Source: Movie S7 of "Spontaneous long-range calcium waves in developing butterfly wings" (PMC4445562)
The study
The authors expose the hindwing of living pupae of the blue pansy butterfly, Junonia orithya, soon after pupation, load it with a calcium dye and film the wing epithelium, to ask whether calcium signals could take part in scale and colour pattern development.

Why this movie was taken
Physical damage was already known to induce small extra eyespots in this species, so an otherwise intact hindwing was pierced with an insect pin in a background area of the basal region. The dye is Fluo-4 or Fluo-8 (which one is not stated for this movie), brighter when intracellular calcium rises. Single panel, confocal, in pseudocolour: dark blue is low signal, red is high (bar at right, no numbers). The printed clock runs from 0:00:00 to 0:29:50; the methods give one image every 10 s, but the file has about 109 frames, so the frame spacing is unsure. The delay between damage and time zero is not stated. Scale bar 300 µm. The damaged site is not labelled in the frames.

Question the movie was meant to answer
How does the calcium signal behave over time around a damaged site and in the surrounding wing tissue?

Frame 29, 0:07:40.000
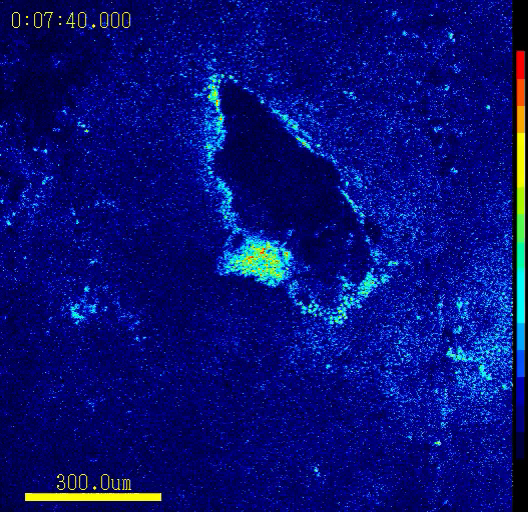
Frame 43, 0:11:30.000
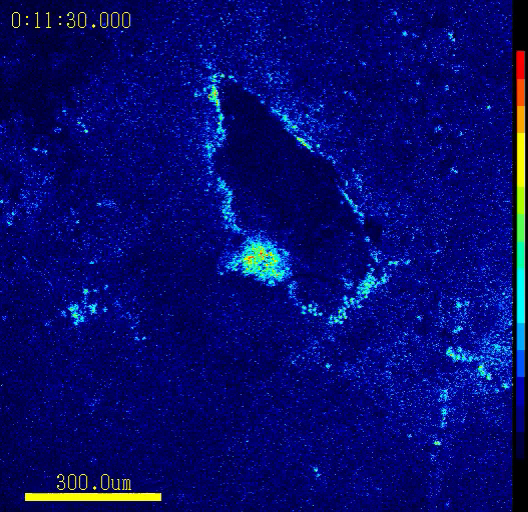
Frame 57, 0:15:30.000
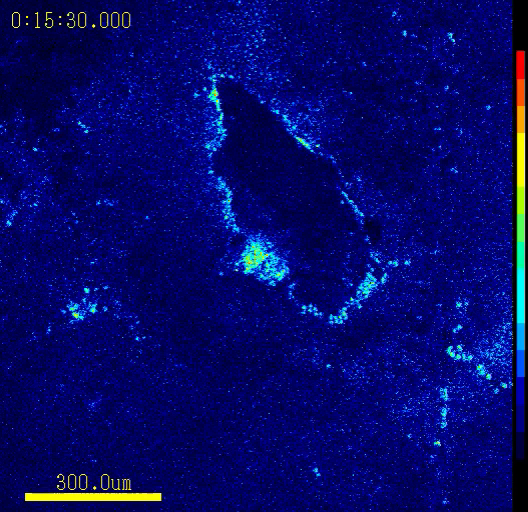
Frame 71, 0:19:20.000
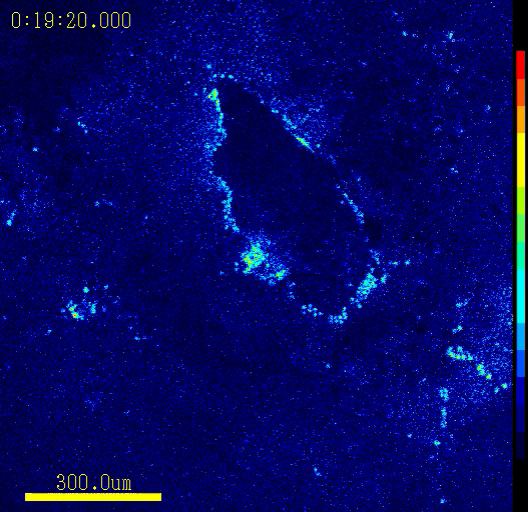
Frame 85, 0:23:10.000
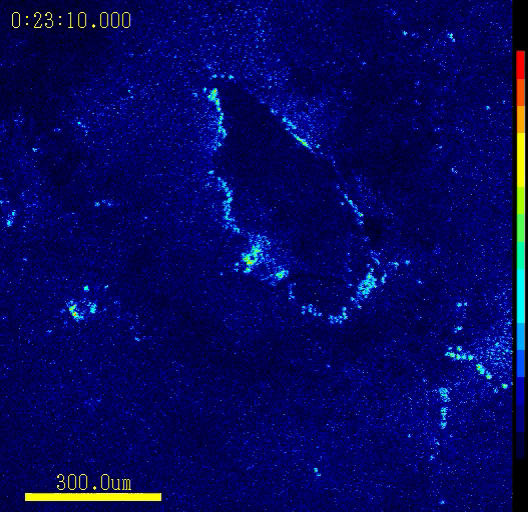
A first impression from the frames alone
One flank fires repeated calcium transients that weaken and slow. Seen: this band is high near 0:05:00, 0:12:30, 0:19:40 and 0:28:30, so the intervals are about 7.5, 7.2 and 8.8 min. The middle two spread about 150-180 µm before becoming faint, but the last is undetectable beyond about 80 µm. Known: wound-associated oscillations every five to seven minutes are reported in this species (PMC11856899). Inference: this is a local excitable or leak-driven oscillator running down, through less ER refilling, less ligand or resealing of the edge. Progressive dye loss could mimic the shrinking range, but not the rises themselves. Four events, the first of them ill-defined, are too few to establish a lengthening period.

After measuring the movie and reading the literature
Wound-side calcium pulses recur without clear weakening
One side of a pin wound in a butterfly pupal wing shows repeated calcium pulses, but they do not weaken at the edge or provably slow, they match the rhythm of undamaged wings, and the paper already plots them as oscillations around the wound.

First, what could not be tested: there is no recording of this wing before the pin, no second wing of this class and no perturbation, so neither cause nor mechanism can be shown. Two tests also went against stronger claims. The rim does not weaken, and only 1 of 4 pulses clearly begins there.

A pin hole in a butterfly pupal wing is surrounded by epithelium whose calcium keeps changing for half an hour. The first reader saw one side pulse four times, weaker and slower each time, and suggested a local oscillator running down.

The pulses are real. The clock is even, the image does not drift, and lower tissue stays flat while the left flank rises. Three clean pulses peak at 12.9, 19.7 and 28.2 min; an earlier high is broad and double-humped. The flank difference is also real in size: all four left upper rim sites rise 8-32% in all three pulses, and no other rim site exceeds 8%.

The run-down is not supported. Close to the rim the last pulse is as large as any (18, 14, 27%). Its reach is shorter, about 70-90 µm against 150-180 µm, but the second pulse was not wider than the third, so this is one short pulse rather than a trend. Two intervals, 7.0 and 8.8 min, do not show slowing. In two undamaged wings, comparable drops in responding area occur in 18-24% of successive pulses and comparable interval steps in 20-27%.

The rhythm is ordinary too: the same undamaged wings have median intervals of 7.4 and 7.5 min, and the paper states 5-10 min. By the first reader's own refutation test, the period is not evidence of a wound oscillator.

The pulses do not share a source. The early one appears first at the top. In the second, tissue right of the apex rises first, though continuity with the left is not shown. The third starts at a rim spot and spreads outward at about 2.6 µm/s. In the fourth the apex leads and the same rim spot follows. Only the third departs from the paper's description of this wing as having no expanding waves, and the strength of that ordering depends on threshold.

The paper already plots oscillations at this hole; one of its regions lies on this flank and peaks at the same times. A 2025 paper on the same species reports wound oscillations every 5-7 min with limited reach, fading and sometimes an outer lead.

I conclude that recurrence and flank dominance stand, weakening and slowing do not, and the core is in the source. Damage may bias where the tissue's rhythm is strongest; that is inference. The decisive test is imaging from before the wound in several wings, with an onset map for each pulse.

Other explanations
1. Wound-edge oscillator running down (first reader), about 0.15. For: rim-centred amplitude, event 3 rim-first, event 4 shorter in reach. Against: rim rise does not fall; only 1 of 4 events is clearly rim-first; interval and reach changes are within undamaged variation.
2. Waves arriving from the apex, top edge or right flank, about 0.3 as a contributor (overlaps with the best explanation). For: early event and event 4 appear first at the top/apex, event 2 first on the right flank. Against: event 3 is rim-first; event 2 on the left is nearly synchronous (rho -0.11), so continuity from the right flank is not shown.
3. Illumination, focus or movement artefact, under 0.03. Against; onset differs by place.
4. Dye loss as the cause of the short last range, about 0.2. For: single-wavelength dye, signal declines throughout. Against: baseline at 90-121 µm falls only 1.70 to 1.59 between events 3 and 4. It cannot cause the rises.

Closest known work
Nearest: PMC4445562 (source, opened): same movie and flank, oscillations plotted; S6 rings at about 5 min intervals. Left as new: which flank dominates, reach per pulse and origin per pulse.
Nearest outside: PMC11856899 (opened): same species, wound oscillations at 5-7 min, spread within a few hundred micrometers, fading, earlier peaks in a farther ROI in one wing. Differs: other dye; no flank comparison or per-pulse origin map in the passages read.
PMC4980486 (opened): fly wing disc waves after mechanical stress, period 13.9 min ex vivo, none constant in vivo.
PMC5317010 (opened): oscillating waves in fly discs with randomly placed origins; not wound-driven.
PMC6409003 (opened): wounded corneal endothelium, amplitude falls with distance from the edge; mammalian culture.
PMC3629559 (abstract only): wound flash through gap junctions, fly embryo.

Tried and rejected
Withdrawn on recheck: that events 3 AND 4 both start at the rim spot. Within the left flank event 4 is ordered from that spot (rho 0.85, 15 tiles), but that area excluded the apex, which leads by about 0.3 min, and its best seed lies up to about 80 µm away.
Settings matter: for event 3 rho from the spot ranges 0.28-0.88 over 13 settings, weakest at the loosest threshold with least smoothing; event 4 0.31-0.88; event 2 -0.55 to 0.06. Spot chosen by eye; neighbouring tiles are not independent, so p-values are too optimistic.
Positive control: the method found outward spread in 4 of 5 S6 windows (rho 0.23-0.85; fifth -0.17), only moderate.
Rejected: splice or clock error, drift, field-wide flicker, rim weakening.
Cannot be run: before-wound baseline, ratiometric calcium, drugs, replicate wings.
S1 and S2 detection thresholds (12% peaks, 8% reach) differ from the main-movie tests, so the comparison is of variability, not absolute range.

